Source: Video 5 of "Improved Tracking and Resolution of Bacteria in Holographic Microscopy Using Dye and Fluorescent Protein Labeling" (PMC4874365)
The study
The authors use a custom off-axis Mach-Zehnder holographic microscope (0.7 NA objectives, 405 or 488 nm laser) to image bacteria and a microalga with and without dyes or a fluorescent protein, and test what the labels do to amplitude and phase contrast.

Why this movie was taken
It is the no-dye control for Bacillus subtilis (strain ATCC6051), to be compared with a culture incubated with the dye NanoOrange. Live cells, rods about 5 µm long with multiple flagella, are in motility medium at room temperature between glass slides or coverslips. There is one greyscale panel and no fluorescence. Images are reconstructed numerically from holograms; cells away from the reconstructed plane appear blurred or surrounded by diffraction fringes. Whether this is an amplitude or a phase reconstruction is not stated. Frame interval and scale are not given for this movie (another species in the paper was recorded at 7 frames per second).

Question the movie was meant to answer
What is the motility of the cells in a culture without dye?

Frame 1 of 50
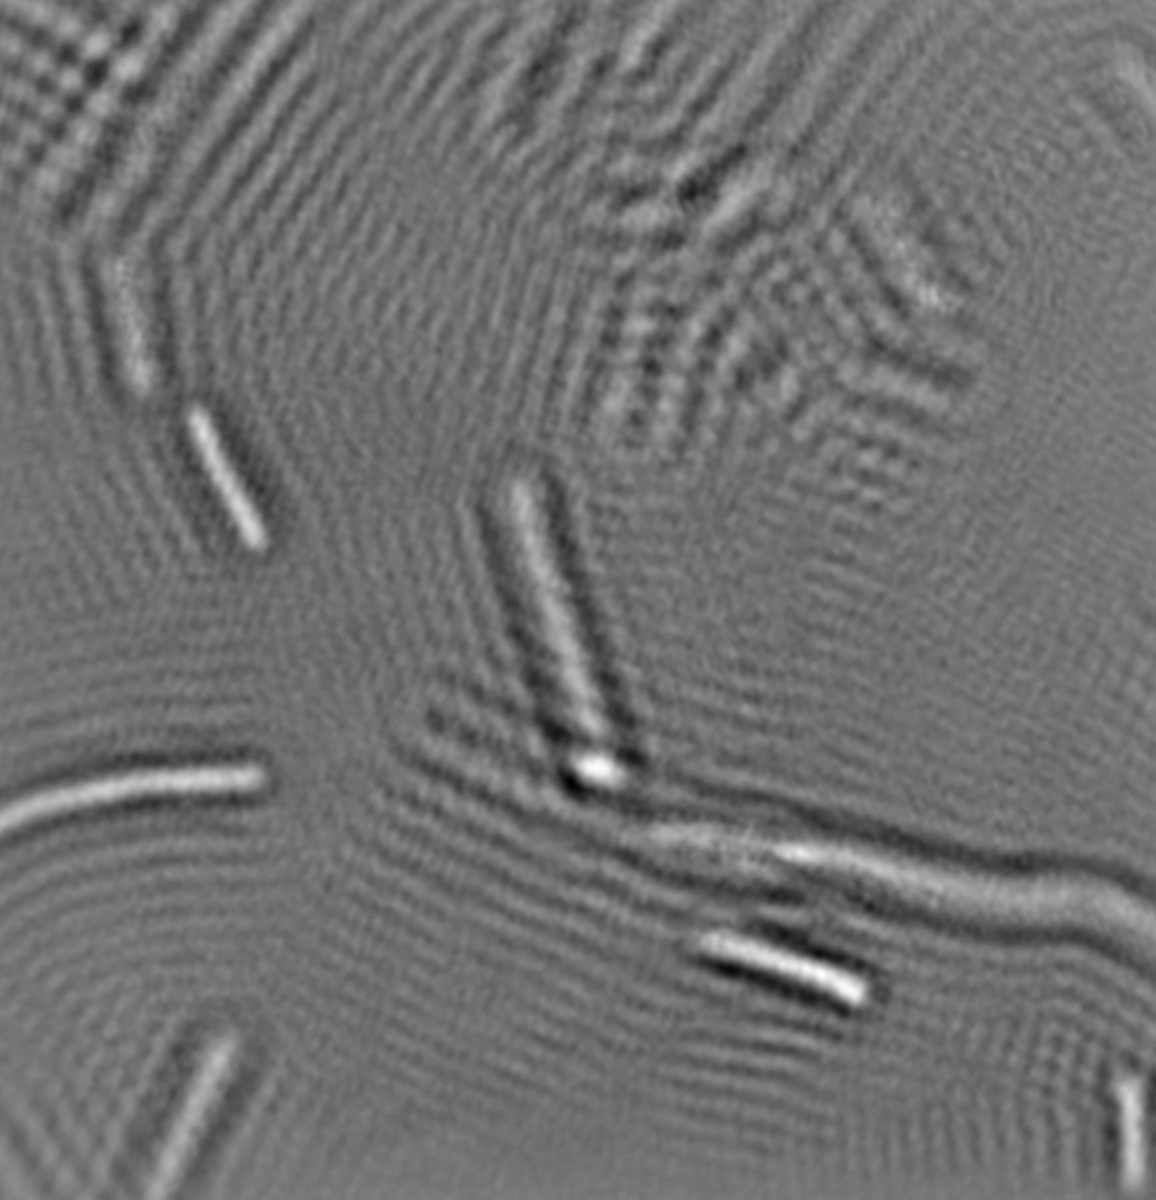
The film shows live *Bacillus subtilis*, a rod-shaped bacterium that swims by rotating many flagella rooted along its sides. In other work, ion flow across the membrane, mainly protons, drives each motor; counterclockwise rotation gathers the filaments into a bundle that pushes the cell forward in a run, and clockwise switching loosens the bundle so the cell tumbles and reorients. The flagella are too thin to see here, so the cell bodies must report motor activity: directed travel would mean swimming, small jitter only Brownian motion. With no NanoOrange present, the film sets the motility baseline against which any effect of the dye can be judged.

The population is mixed. Several short, straight rods are probably single cells or pairs about to separate, while longer, gently curved bodies extend beyond the field and are probably chains of unseparated daughters or elongated filaments; no septa are resolved to decide. In growing *B. subtilis*, sessile chains commonly coexist with motile single cells. Cells lie at several depths, some sharp and others reduced to diffraction fringes, so they occupy a volume of liquid. The compact bright body at one long rod's end could be a cell seen end-on, a spore or a particle. One frame cannot show who is swimming.

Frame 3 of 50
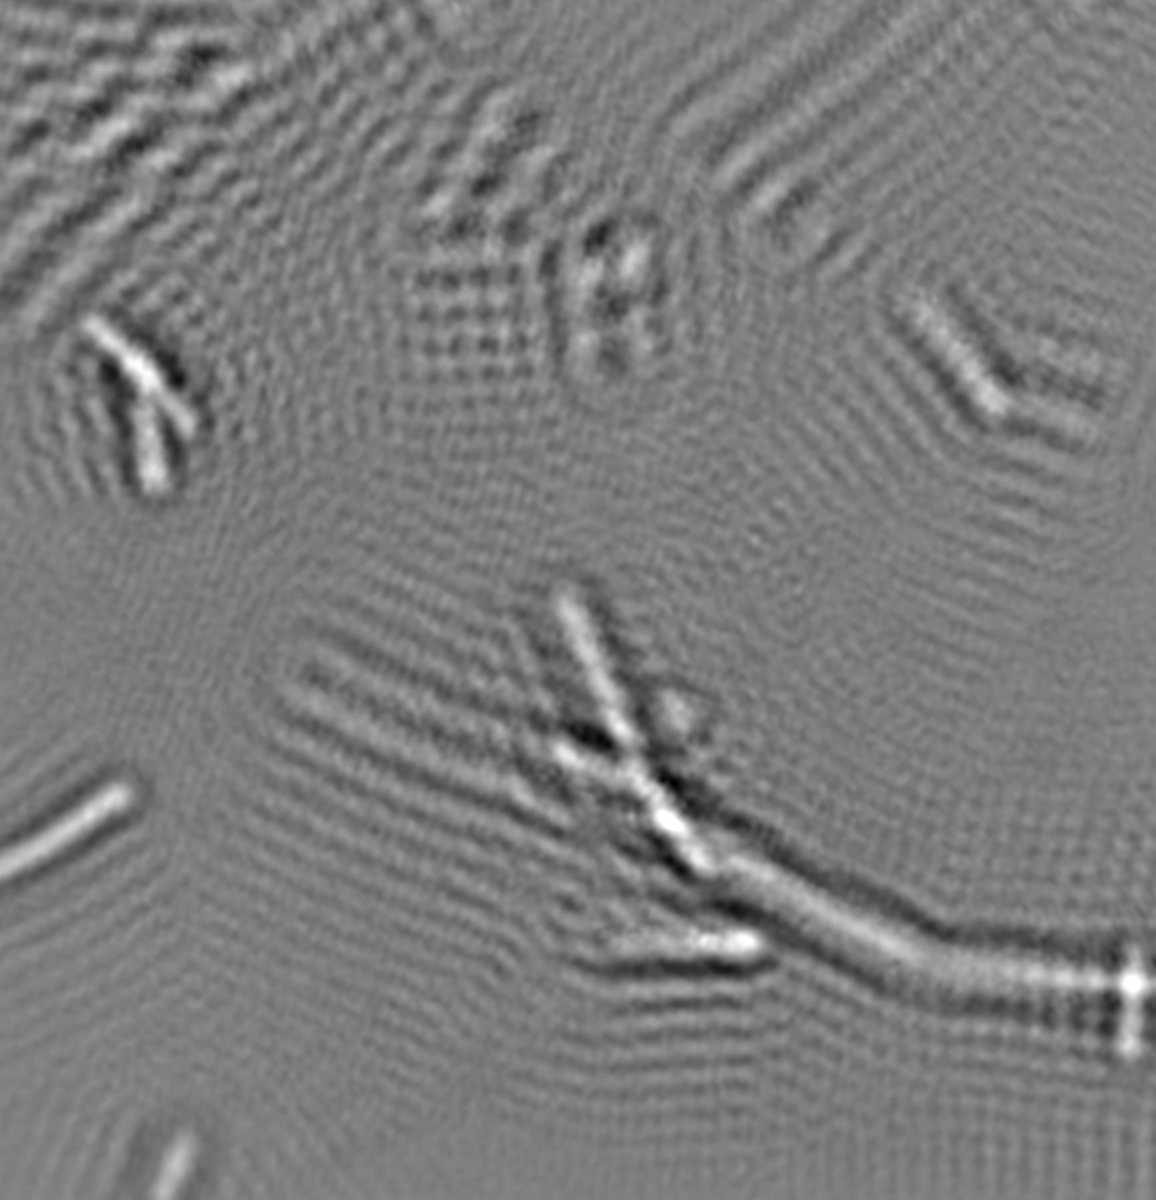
Most resolved cells are swimming, and motility extends to at least some of the long bodies. The two short rods near the upper left pass each other in opposite directions, one covering almost a body length, while the rod at the right edge moves lengthwise until it overlaps the long body. Neighbours taking such different courses rule out bulk flow as the main cause, and repeated steps along the cell axis are unlike Brownian jitter. Flagellar bundles are probably pushing these cells in runs. The rod beneath the long body also turns gradually and blurs at its leading end, probably tilting out of the focal plane rather than tumbling.

The central long rod also advances, and the curved one at the left withdraws lengthwise. My suggestion that long forms might be sessile chains therefore does not hold for these two. The longest body changes its bend, showing flexibility; flagella along it or passing swimmers could supply the force. Overlap around the compact body leaves its identity open.

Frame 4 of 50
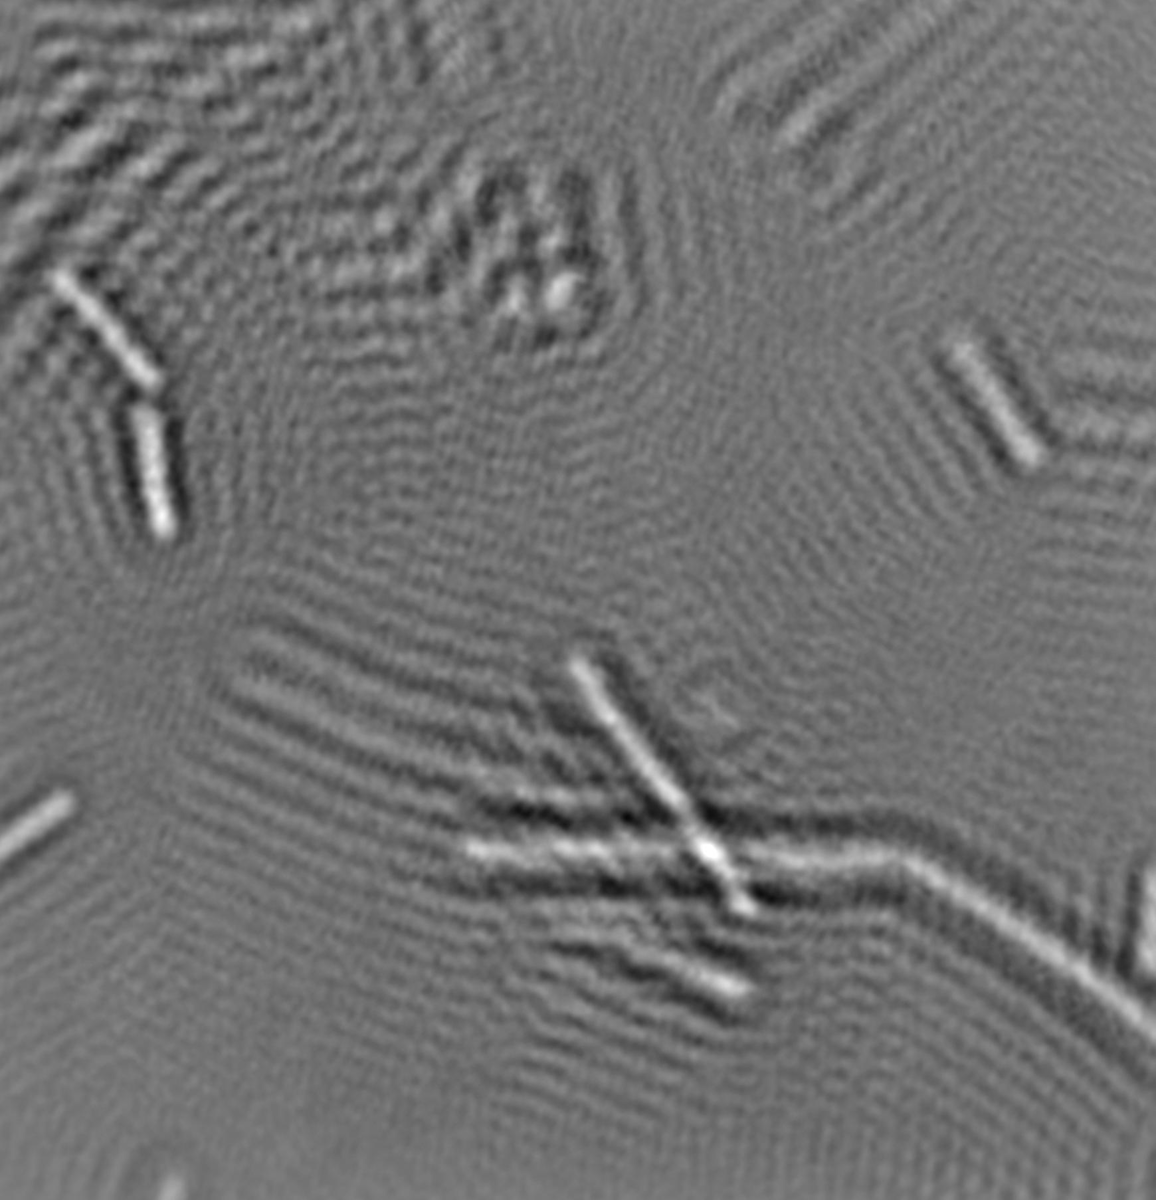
The swimmers keep their headings, so motor-driven runs are continuing with no clear tumble among the sharp cells. The two short rods at upper left have gone on past each other and now lie almost end to end, like freshly divided sisters, but their earlier overlap shows they are separate cells going opposite ways. The curved rod at the left withdraws further, and the right-edge rod has passed the long body. The central rod slides along its own axis across that body without visible deflection, so the two probably lie at different depths.

The longest body's bend has flipped to the opposite side. It may be rolling about its long axis: a swimming cell's body counter-rotates against its flagella, and a rolling kinked chain would show its bend on alternate sides. Flexing, or a second bend moving into view, could look the same. The short rod beneath it pivots more than it advances, perhaps turned by flow from its larger neighbour.

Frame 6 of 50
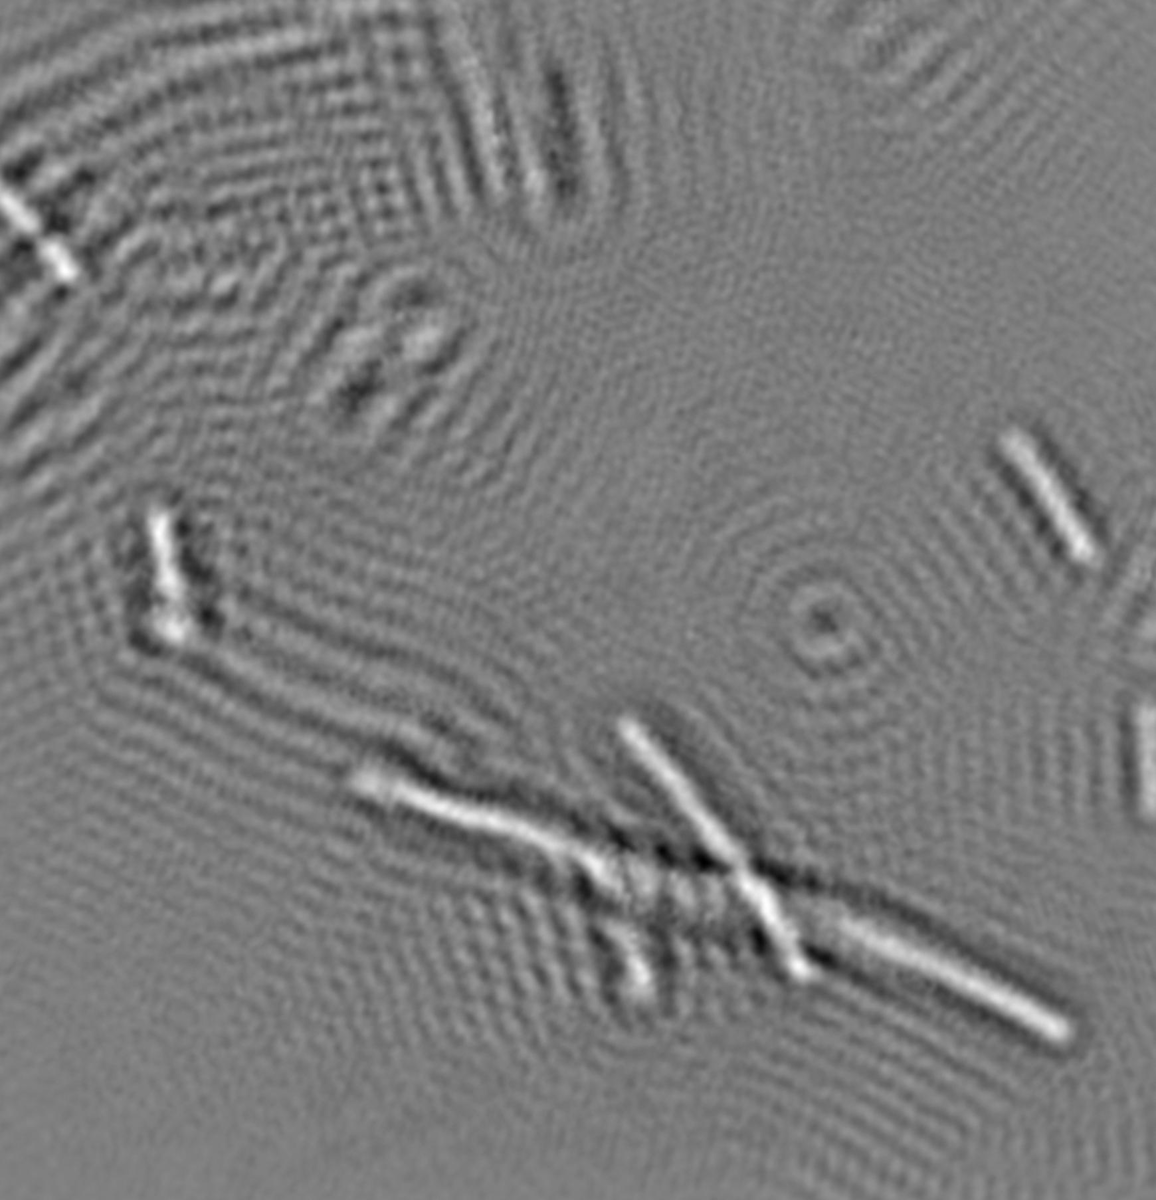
The longest body is swimming as one unit, and its motion now favours rolling. It slides lengthwise toward its free end, bringing its other end into the field; at roughly six short-rod lengths it is probably a chain. Its bend points first to one side, then to the other and partly back, staying at about the same distance from the leading end, and the middle now blurs while both ends stay sharp. A fixed kink rotating through depth would do this as flagella along the body drive it forward and turn it. Active flexing is less likely but not excluded.

The compact body that began at the central rod's tip has come free and travels away on its own, about one short-rod length over the interval, as a faint ringed spot. It keeps pace with the rods on its own heading, so it is probably a swimming cell, small or well out of focus, rather than a spore or an inert particle.

The short swimmers keep their runs, most covering nearly a body length, while the central rod advances less. The upper-left rod is leaving the field, and the curved rod has left. The short rod beneath the chain keeps pivoting the same way with little net travel; a tumble, a wall contact or flow from the chain could explain it.

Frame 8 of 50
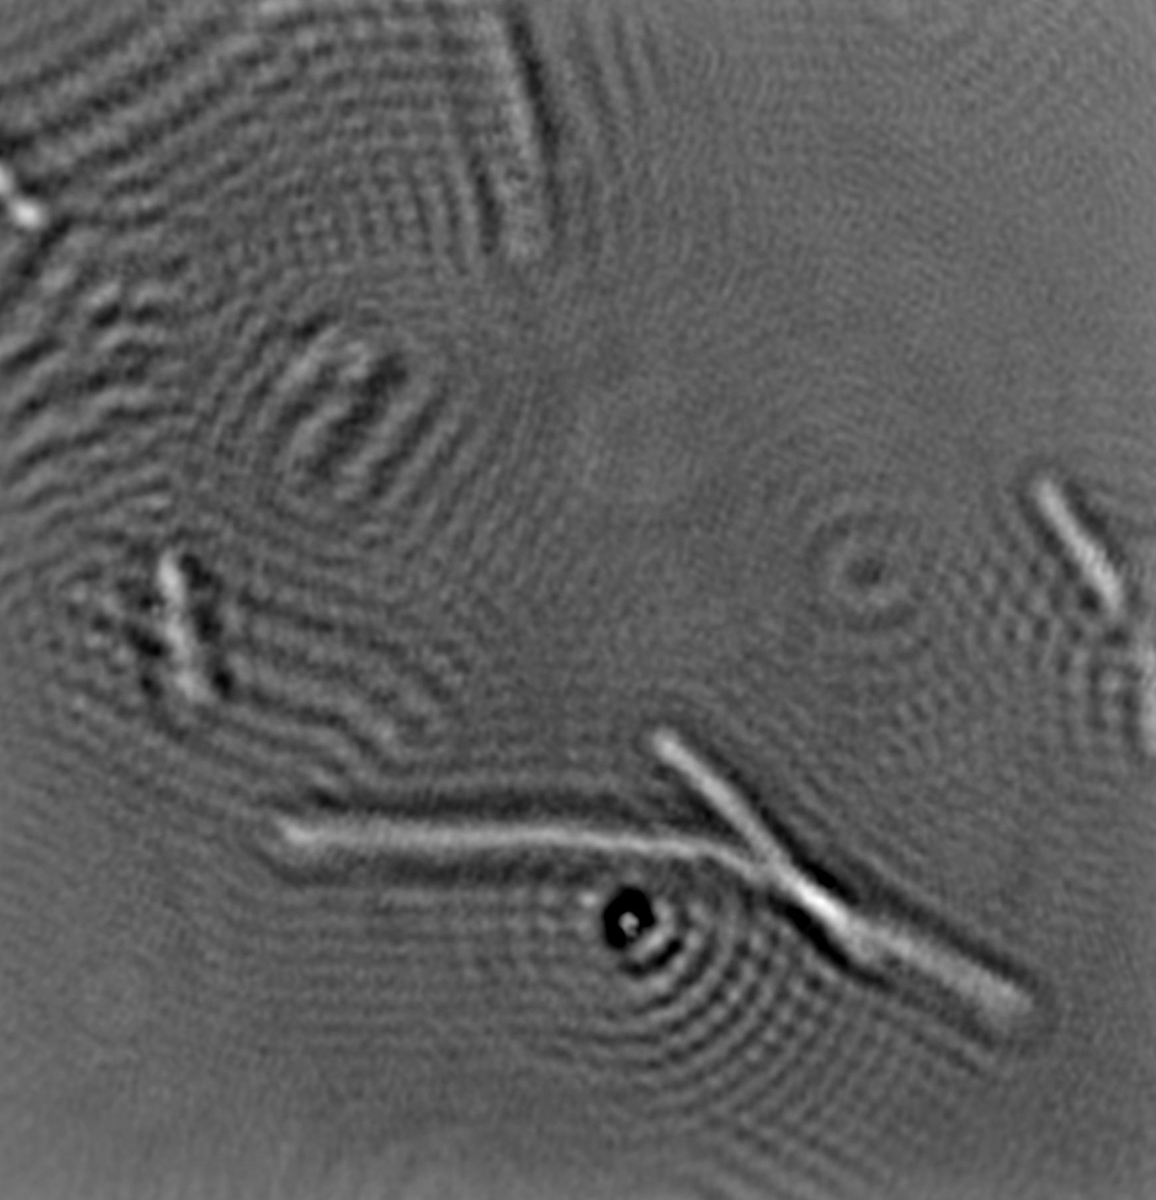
The short rod beneath the chain is turning out of the focal plane. Its projected body has shrunk to a compact ringed spot near the same place, as expected of a rod seen almost end-on. This supports tilting in depth over simple in-plane pivoting, and explains its small lateral travel. It may be swimming along the viewing axis, reorienting in a tumble, or held by one pole at the glass; flow from the chain could also have tipped it. The other ringed spot, farther from the chain, behaves differently: it goes on travelling steadily, so a round projection alone does not mean a cell has stopped.

The chain keeps swimming with the same end leading. Its middle is sharp again, with one shallow bend, while its trailing end softens, which fits a kinked body rolling back into the plane. The central rod advances the opposite way and turns several degrees toward the chain's axis. Hydrodynamic or steric alignment is possible, though self-steering or wobble could do this without contact.

The other sharp rods continue along their axes by about 0.4 to 0.5 body length. Frame 7 repeats frame 6, so this is a single step, and it matches the earlier pace: flagellar propulsion has not slackened.

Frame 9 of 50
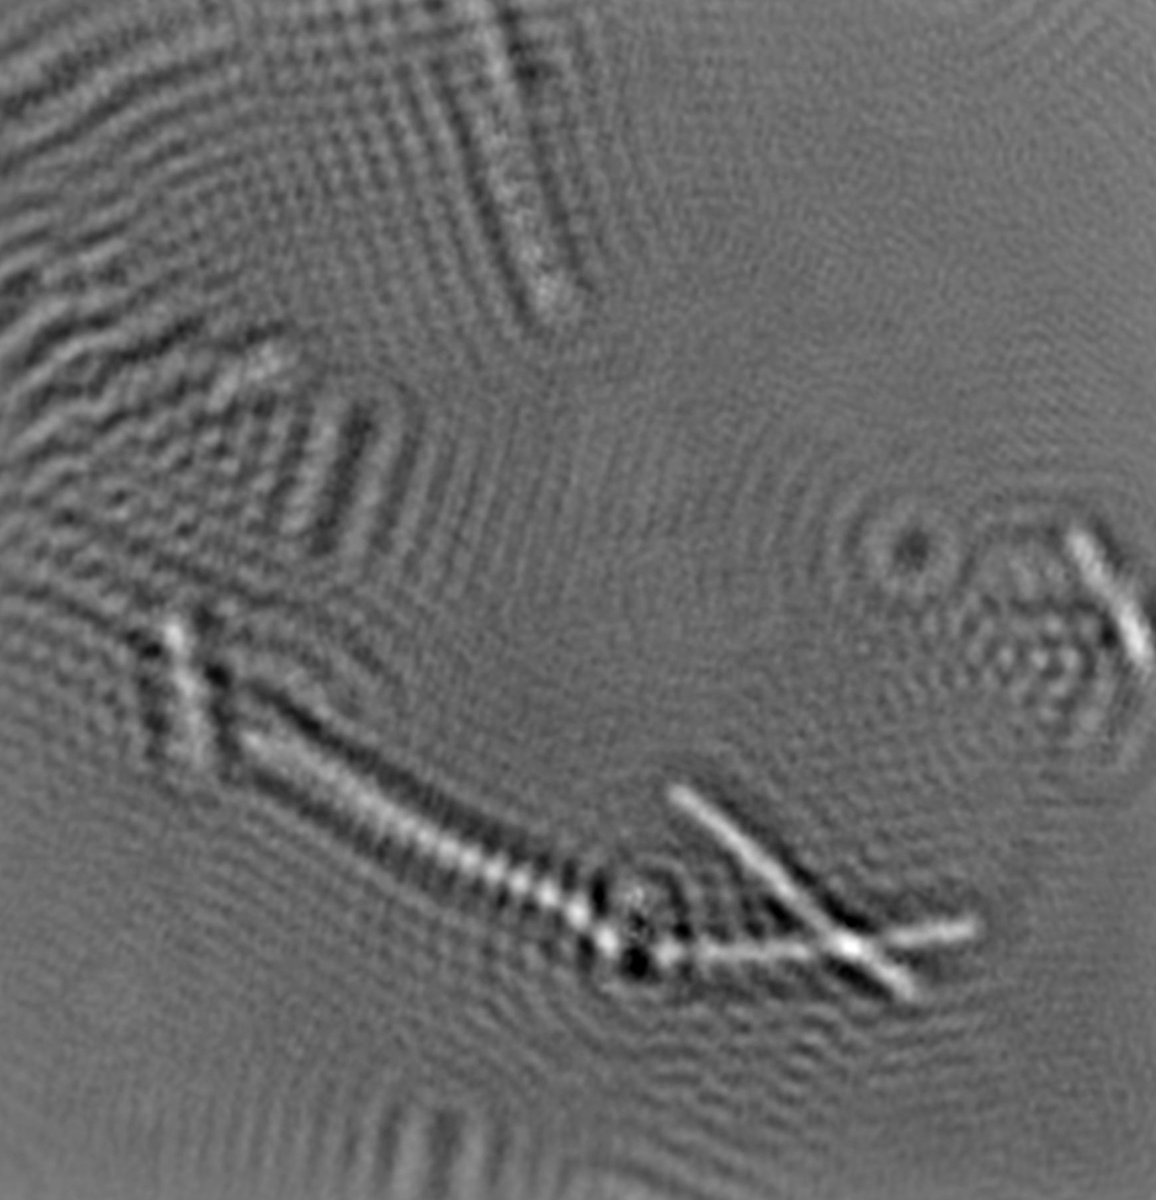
The chain is rolling as it swims: its kink has flipped to the opposite side in one frame while staying about the same distance behind the leading end. Overall length and mean axis barely change, and the two halves swing in opposite senses. A fixed bend turned through roughly half a revolution explains this better than active flexing; counter-rotation against its flagella is the probable cause. Sampling could hide extra turns. The bead pattern along the leading half is probably interference with the near end-on cell, so it does not reveal septa.

The kink now overlaps that compact cell, which has hardly travelled; contact remains possible. The central rod keeps running while the chain's trailing half sweeps across its path, favouring separate depths over collision, although it turns a few more degrees toward the chain's axis.

The sharp short rods each advance about 0.4 body length along their axes, and the blurred long body at the top also moves lengthwise. Runs therefore continue across cell lengths.

